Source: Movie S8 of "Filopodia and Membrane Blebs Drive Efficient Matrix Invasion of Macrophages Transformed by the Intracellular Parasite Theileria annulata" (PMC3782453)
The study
The authors use TaH12810 cells, a line of bovine (Holstein) macrophages infected and transformed by the intracellular parasite Theileria annulata. They embed the cells in three-dimensional gels and use live and fixed-cell microscopy to study cell shape, the cytoskeleton and movement.

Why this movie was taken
It is the fluorescence view of living cells embedded in matrigel; Movie S7 is the matching grey-scale view. No drug treatment is mentioned. The single grey-scale channel shows GFP-labelled actin (brighter means more signal). The caption and figure legend say actin-GFP/EGFP-actin, whereas the main text says lifeact-GFP, so the exact probe is uncertain. Single panel, time-lapse, probably wide-field. The caption gives 60 s intervals and 300 min of recording, but the printed clock runs from 0 to 180 min, so the time per frame is uncertain. Scale bar 10 µm.

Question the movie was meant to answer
Where in the cell is the actin signal while cells are in matrigel, and how do its distribution and the cell's shape and position change over time?

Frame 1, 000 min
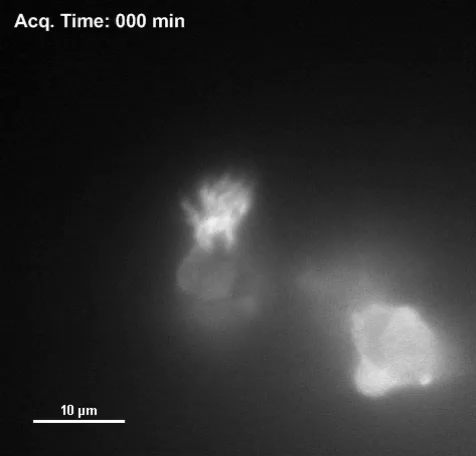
These are bovine macrophages carrying *Theileria annulata*, a parasite that lives free in the host cytoplasm and keeps the cell proliferating and invasive; the schizont itself is unlabelled here. To move through matrigel, a dense basement-membrane-like gel, a macrophage must push its surface into the matrix, gain some grip or digest a path, and bring its bulky nucleus along behind. In other migrating leukocytes, actin polymerisation drives the front while myosin II contracts the cortex and rear. The GFP probe shows where actin collects, and the movie asks whether that site is stable and whether the cell's shape and position follow it.

One cell is already strongly polarised. It concentrates actin at one end in a ruffled cap about 8 µm across, with ragged, finger-like projections, while the rounded body behind holds only weak, diffuse signal and probably contains the nucleus and parasite. The cap looks like a protrusive front, but a single frame cannot show which way the cell moves, and a contracted rear remains possible. Its neighbour is in two parts: a compact, brightly and evenly labelled lobe with a blunt bulge, and a dim haze on the side toward the polarised cell. In the matching transmitted-light view (Movie S7) the haze is a round, spiked lobe about 7.5 µm across, joined to the compact one, so this cell probably straddles a waist. Its even signal need not mean less organised actin, because out-of-focus light contributes.

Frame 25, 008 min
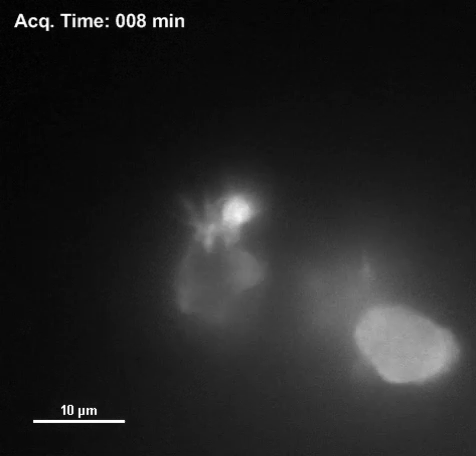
Both macrophages are blebbing, but neither moves away through the gel. In the polarised cell, smooth rounded lobes swell from different sides of the body, each gone or reshaped in the next view a minute or two later. The neighbour's bulges come and go around its edge in the same way, leaving it a smooth oval by 8 min, so its earlier blunt bulge was probably a bleb. In other cells, myosin II squeezes the cortex until membrane detaches locally and cytoplasm flows in; a new actin cortex then pulls the bleb back. The lobes' weak, even signal fits cytoplasmic filling.

The actin cap, by contrast, stays at the same pole. Its fingers splay and shift for about 6 min, then actin brightens on one side and becomes a compact ball about 3 µm across as the other fingers fade. This may be local contraction, a closing ruffle or an actin-rich bleb; movement out of focus could exaggerate it. The cap may be anchoring the cell, but no adhesion is visible.

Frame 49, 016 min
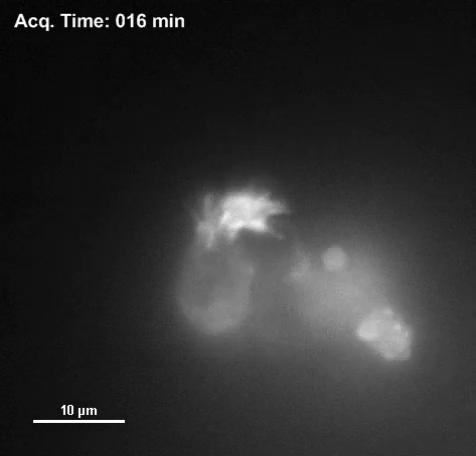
The neighbouring macrophage is moving its contents out of its compact lobe and into its round lobe, toward the polarised cell. Its sharp oval shrinks from about 11 to 6 µm, mostly after 10 min, and ends bright and knobbly, like a contracted rear. Meanwhile the hazy lobe brightens relative to the rest, and a round bleb stands out on it by 16 min. In the matching transmitted-light view the two changes are coupled: between 8 and 16 min the round lobe's profile grows from about 55 to 74 µm² as the compact lobe empties beside it, so defocus alone does not explain the shrinking oval. Myosin-driven squeezing of the rear would do this, though pulling from the front is equally possible and neither is labelled.

The polarised cell reopens its actin ball into fingers by 10 min, which argues against lasting collapse. The cap then widens to about 10 µm toward the neighbour while the body stays put, so actin is remodelling without carrying the cell forward. A faint strand spans the gap at 12–15 min. It is rooted on the neighbour's round lobe, so it is probably that cell's filopodium; true contact with the cap is unclear.

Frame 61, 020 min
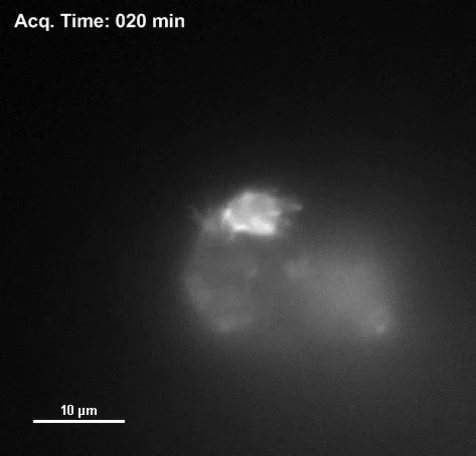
The neighbouring macrophage withdraws its compact end almost completely, which supports the idea that this is its rear. The round bleb on its other lobe is gone by 17 min. The knobbly end then smooths, briefly draws to a point at 18 min, as a rear does when it peels off a last attachment, and dwindles to a spot under 1 µm. In the matching transmitted-light view the round lobe holds its new size, about 9.7 µm across against 7.5 µm at the start, and only a crumpled remnant is left where the compact lobe was. The cell has therefore probably shifted most of its contents into the lobe nearer the polarised cell, although that lobe's edge does not advance further in these minutes. Its haze dims a little because it lies at another depth and the bleb has gone.

The polarised cell keeps its actin at the same pole while reshaping it from a ragged fan into a body about 6 µm across with a brighter rim and one persistent finger. That could be a ruffle folding into a cup, or cortex around a bulge. The weakly labelled body keeps changing its lobes, with a brief actin streak on its neighbour-facing side, but stays put.

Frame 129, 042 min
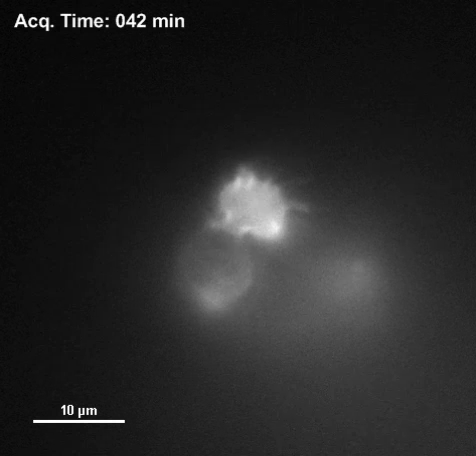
The polarised macrophage begins to inflate a front lobe from its actin cap. The cap splays into a broad fan at 27 min, skews into outward fingers by 31–35 min, then fills out into a ruffled body about 8 µm across by 42 min; its bright area rises from roughly 32 to 56 µm². Its outer edge ends about 1.5 µm further into the gel while its base hardly moves, which favours a protrusive front over a contracted rear. In the matching transmitted-light view, a smooth, clear dome swells among the fingers from about 35 min, free of granules and joined to the body by a waist. Actin-rich cytoplasm, perhaps driven by pressure as well as polymerisation, is therefore entering ahead of the organelles.

The body still blebs, with a lobe on its side that shrinks from 23 to 27 min and another at about 33 min. After 35 min its opposite end draws in by about 2 µm and its rim brightens into a crescent. The transmitted-light view shows the same shortening in a sharply focused body, so this is real; actomyosin contraction could be pushing contents forward, but myosin is unlabelled.

The neighbour loses its last terminal spot by 27 min and now consists of its round lobe, which keeps its size and place.

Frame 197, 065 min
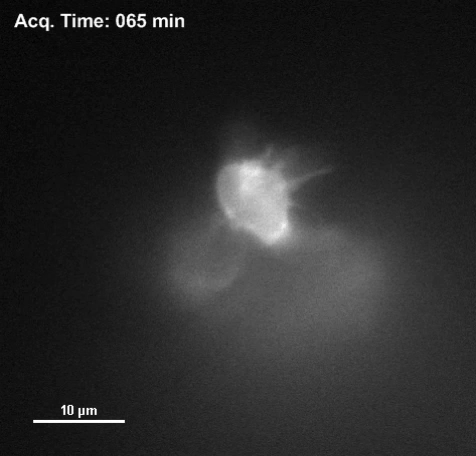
The polarised macrophage keeps enlarging its actin-rich front lobe while the body behind stays in place. The cap's bright area grows from about 56 to 69 µm², and its outer edge advances by roughly 1.7 µm. The opposite end of the cell, which had drawn in, pushes out an angular lobe at 46 min and rounds up again by 50 min; in the matching transmitted-light view the body's profile stays close to 81 µm², so it has not yet begun to empty. The cell is therefore building space ahead before bringing its bulk through.

Within the cap, the ragged outline gives way to a smoother oval about 9 µm long, which is still free of granules in transmitted light. Thin spikes keep forming on the outer and neighbour-facing sides, one reaching nearly 5 µm by 65 min. These resemble filopodia, bundled actin that may probe or hold the gel; neither role can be read here. A faint haze beyond the cap at 65 min matches another outward process seen in transmitted light, lying out of focus.

The neighbour's haze broadens back toward the cap base, probably because this cell is extending at another depth; contact cannot be judged.

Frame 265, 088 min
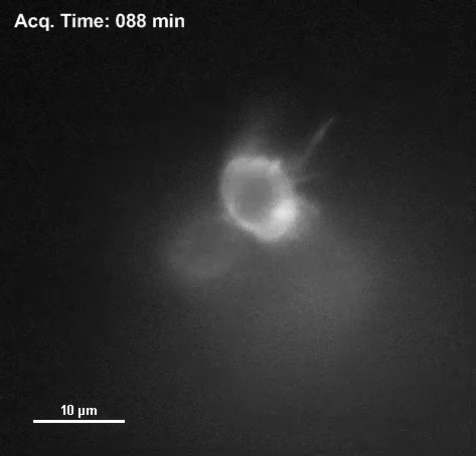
The polarised macrophage starts to pass its granular contents through the waist into the actin cap, so the cap turns from a filled mass into a shell. The cap's interior dims slightly from about 76 min, first on the side near the body, and sharply after 84 min, leaving an actin-rich rim around a weaker centre. In the matching transmitted-light view a small outlined, granular compartment appears beside the waist at 79–82 min, exactly where the signal falls, and is about 4 by 5.5 µm at 88 min. This makes an open ruffle cup or a mere focal change unlikely. Organelle-rich cytoplasm, perhaps led by part of the nucleus, is probably displacing actin-rich cytoplasm outward. The body's profile meanwhile drops from about 75 to 69 µm² between 74 and 88 min, and its far end draws in while its rim stays sharp. Rear contraction or pulling from the cap could each drive this.

A patch about 2.5 µm across brightens on the cap's neighbour-facing base. Spikes keep turning over on the outer and neighbour-facing sides, and a pointed corner forms on the opposite shoulder at 76–84 min, then rounds off. By 88 min a thin, filopodium-like process about 6 µm long points further outward. The cap itself advances by under 1 µm, and the neighbour's haze fades.

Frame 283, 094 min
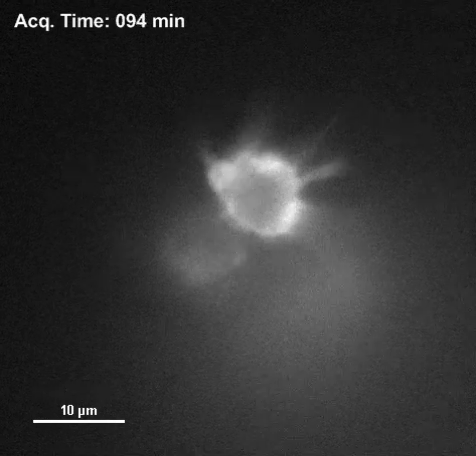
The polarised macrophage extends and withdraws actin-rich processes from its cap within minutes, without further advance of the cap or body. The patch at its neighbour-facing base sends out a short foot by 90 min; this fades by 93 min, leaving actin spread around the rim. Near the long filopodium-like process, a broad blade about 7 µm long appears at 91 min and widens to a blunt tip at 92 min. That shape suggests a branched actin sheet or inflated protrusion rather than a single filament bundle. It is reduced to a stub by 93 min, through retraction or tilting out of focus.

A horn on the opposite shoulder shortens after 92 min, leaving a bright knob about 3 µm across, probably where retracted actin collects. Meanwhile a side spike thickens to about 5 µm. These processes may probe the gel or hold it; neither can be read from actin signal alone.

The rounded, weaker centre persists while the margin changes, although it becomes less distinct by 94 min. In the matching transmitted-light view it remains an outlined granular compartment about 5 by 6 µm, so it is enclosed contents rather than a transient open cup. The body behind stays close to 69 µm², so no measurable amount crosses the waist in these few minutes.

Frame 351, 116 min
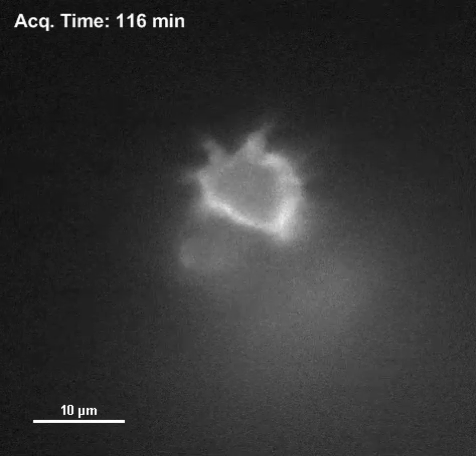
The polarised macrophage keeps feeding its body through the waist into the actin-bounded front. The weaker centre widens to roughly 9 by 7 µm and spreads toward the shoulder away from the neighbour, while the far end of the dim body draws in by about 2 µm. In the matching transmitted-light view the two are coupled: granular contents fill the front lobe as the still sharply focused rear lobe falls from about 69 to 59 µm². Contents are therefore moving forward rather than merely leaving focus. A bright actin band along the cap's body-facing edge by 116 min could contract or guide the passage, but myosin is unlabelled.

The front does not commit to one protrusion. Neighbour-facing spikes shorten after 97 min, a blunt outer lobe swells at 101 min and is gone by 105 min, and the opposite shoulder sends out a process about 5 µm long. By 109 min that shoulder is a wedge with a bright tip, while a broad process also pushes out from the neighbour-facing side of the outer margin at 107–111 min and then withdraws. The wedge broadens and is absorbed into a cap about 1 µm wider, and the outer edge gains about 1 µm too. My early placement of the nucleus in the dim body becomes less secure as its contents cross.

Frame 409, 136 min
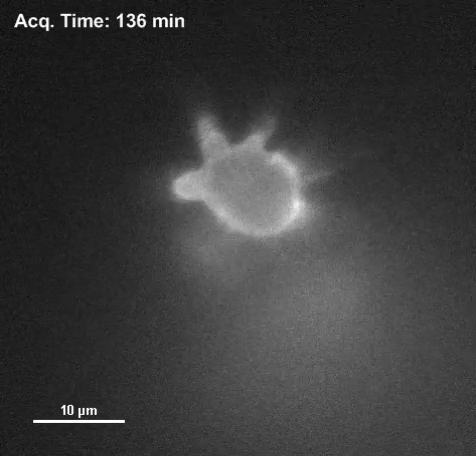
The macrophage transfers much of what remains in its rear lobe, and the region I have called a cap becomes the main cell body. The actin shell now surrounds a smooth, weaker centre about 11 by 8 µm. In the matching transmitted-light view this centre is packed with granules, while the sharply outlined rear lobe shrinks from about 59 to near 43 µm² by 133 min. The dim body fades in fluorescence for that reason more than through defocus. Large contents, perhaps including the nucleus, have probably crossed.

Around the front, actin-rich processes emerge on several sides at once, so none becomes a lasting leading edge. By 120 min the angular cap has rounded up and bears spikes on both flanks beside two outward horns. A broad process extends about 4–5 µm from the neighbour-facing corner at 132 min, but by 136 min only a bright cortical patch remains there. On the opposite shoulder, a thick spike shortens to a stub at 132 min, shoots out again to about 6 µm with a bright tip at 134 min, and by 136 min has collapsed to a blunt knob about 3 µm wide. The knob is thus a withdrawn process, or a swelling at its base, rather than a new outgrowth; its strong signal means it is probably actin-rich rather than a fresh, actin-poor bleb.

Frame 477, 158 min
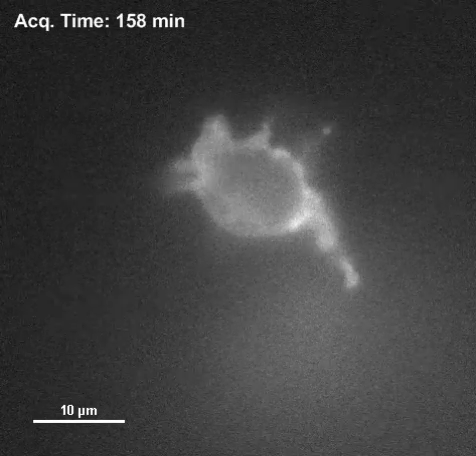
The macrophage finishes drawing its rear through the waist, so the whole cell has now moved into the space its actin front occupied. The dim lobe behind is almost gone by 155 min. In the matching transmitted-light view it shrinks in focus from about 38 µm² at 141 min to 12 µm² at 156 min, and by 158 min only a bud of 2–3 µm sits on a front packed with granules. The nucleus and parasite have therefore almost certainly crossed, although neither is labelled. This gradual emptying fits absorption into the main body, not defocus or shedding.

Meanwhile the bright actin patch at the neighbour-facing corner sends out a process about 6 µm long by 139 min, loses it by 143 min, then starts again by 151 min. After 155 min this attempt extends quickly to roughly 10 µm, toward the neighbour's haze. The patch may concentrate actin nucleators, so protrusion restarts there. Its knobbly, narrowed shape could reflect squeezing through matrix pores; contact with the neighbour cannot be judged.

Elsewhere, an outer horn opens into a cup-like loop at 151 min and collapses by 155 min, when a smooth, round bleb about 4 µm across swells on the opposite shoulder and is reabsorbed within a few minutes. Pressure-driven protrusion therefore continues beside the actin-rich processes.

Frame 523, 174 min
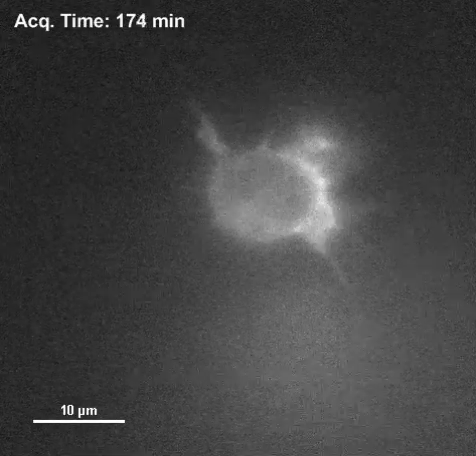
With its rear absorbed, the macrophage rounds up and shifts its actin from an all-round shell to one side, as if choosing a new front. By 161 min the 10 µm process has thinned to a tapered foot. From 163 min actin builds into a thick crescent from that corner along the adjoining outer flank, where blurred ruffles and blunt protrusions turn over. On the opposite shoulder, the broad horn narrows into a process about 6 µm long, then shortens, and the small side spikes beyond it are almost gone by 174 min. In the matching transmitted-light view the last bud of the old rear flattens away by about 163 min.

The edge opposite the crescent draws in by about 2 µm, but the granular contents shift less than 1 µm toward the crescent, and nearby cells seem to drift by about 0.4 µm the same way. This is therefore mostly reshaping, a change of polarity with little new travel. The foot thickens again at 171 min, then shrinks, leaving a thread ending near the old tip. That tip may be held by the matrix, which would give the cell some grip, but no adhesion is visible. The crescent could be a new front or a contracting cortex; its ruffles favour a front.

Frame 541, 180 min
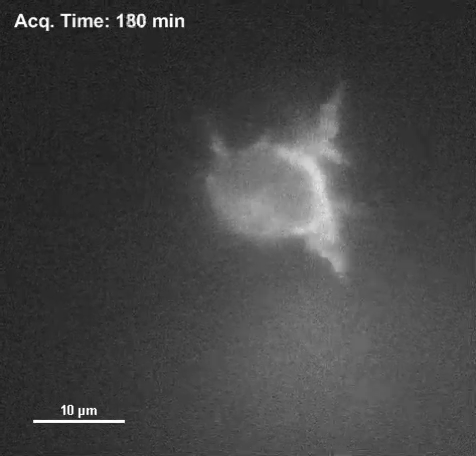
The macrophage keeps its actin crescent on the same flank and extends processes from both ends of it, but the body does not follow in these last minutes. At the outer end, a bright knob about 2 µm across at 176 min spreads into a hooked ruffle, and beside it a process emerges from 177 min and thickens, reaching about 8 µm by 180 min. At the neighbour-facing corner, the thread fades, returns and bends until, between 179 and 180 min, actin-rich material fills a foot ending near the old tip, so the cell probably reuses this path, though focus also shifts. A mid-flank spike lasts only a minute or two, and the opposite shoulder's horn shrinks to a stub.

The crescent between the two processes becomes a smoother band, perhaps under actomyosin tension. Across the recording, actin marks the front: the early cap inflated, and the organelle-filled body then passed through a waist into it. By comparison with the matching transmitted-light view, the centre of that body ends about 11–12 µm, roughly one body length, from where it began. Individual spikes and feet mostly came and went without net travel; the lasting movement came from filling the front lobe and emptying the rear.

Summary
A *Theileria*-transformed macrophage in matrigel moves about one body length by inflating an actin-rich front and then passing its body through a waist into it. At 0–20 min the cell held a ragged actin cap at one pole, while its weakly labelled body blebbed. Its neighbour emptied a compact lobe, gone by 27 min, into a round lobe that grew from about 7.5 to 9.7 µm, probably the same manoeuvre. By 42 min the cap had filled out into a clear dome, and by 65 min it had grown to about 69 µm² with its edge 3 µm further out, while the body stayed near 81 µm². At 76–88 min the cap became an actin shell around a weaker centre, which the matching transmitted-light movie (S7) shows to be granular contents. These filled the front as the rear lobe shrank to 59 µm² at 116 min, 38 µm² at 141 min and a small bud at 158 min. Spikes, horns and blebs turned over meanwhile, one process reaching about 10 µm. By 174 min actin had gathered into a crescent on one flank, with little further travel by 180 min.

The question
The movie answers this well for one cell when read beside S7. Actin signal concentrates in protrusions and cortex at the front: a polar cap at 0 and 20 min, a filled dome at 42–65 min, a shell from 88 min, then a flank crescent at 180 min. Shape changes within minutes. The actin-rich front advances only about 6 µm by 158 min, but the organelle-filled body ends 11–12 µm from its start, because it moves into the front. The rear lobe stays sharply focused in S7 as it shrinks, so defocus does not explain its loss. In Movie S10 another cell also carries an actin-rich cap with fingers ahead of a weakly labelled body. The file holds one new image per clock minute, consistent with 60 s intervals. The display seems rescaled to the brightest actin, so absolute levels cannot be compared over time, and the probe remains uncertain.

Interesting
First, the front inflates for about half an hour before any granules enter it (42–79 min), and the transfer then takes about 80 min (79–158 min). Fairly sure of the sequence; whether the rear pushes or the front pulls is unknown. In cancer cells in hydrogel channels, pulling and pushing forces both come into play (PMC11338266). Label myosin II, DNA and the schizont, image in three dimensions, and inhibit myosin or matrix proteases.

Second, the neighbour transfers its contents within about 20 min, much faster. It may already have been halfway through, or its waist may have been wider or its grip better. Moderately sure of the transfer, unsure of the reason. Measure waist width, matrix deformation and transfer time in many cells.

Third, the neighbour-facing corner keeps a bright patch and protrudes repeatedly (88–180 min), with a late foot ending near an old tip. It could be a lasting nucleation site or a held adhesion with a cleared track. Reuse is fairly sure, the cause unknown. Image Arp2/3, a formin, an adhesion marker and labelled matrix.

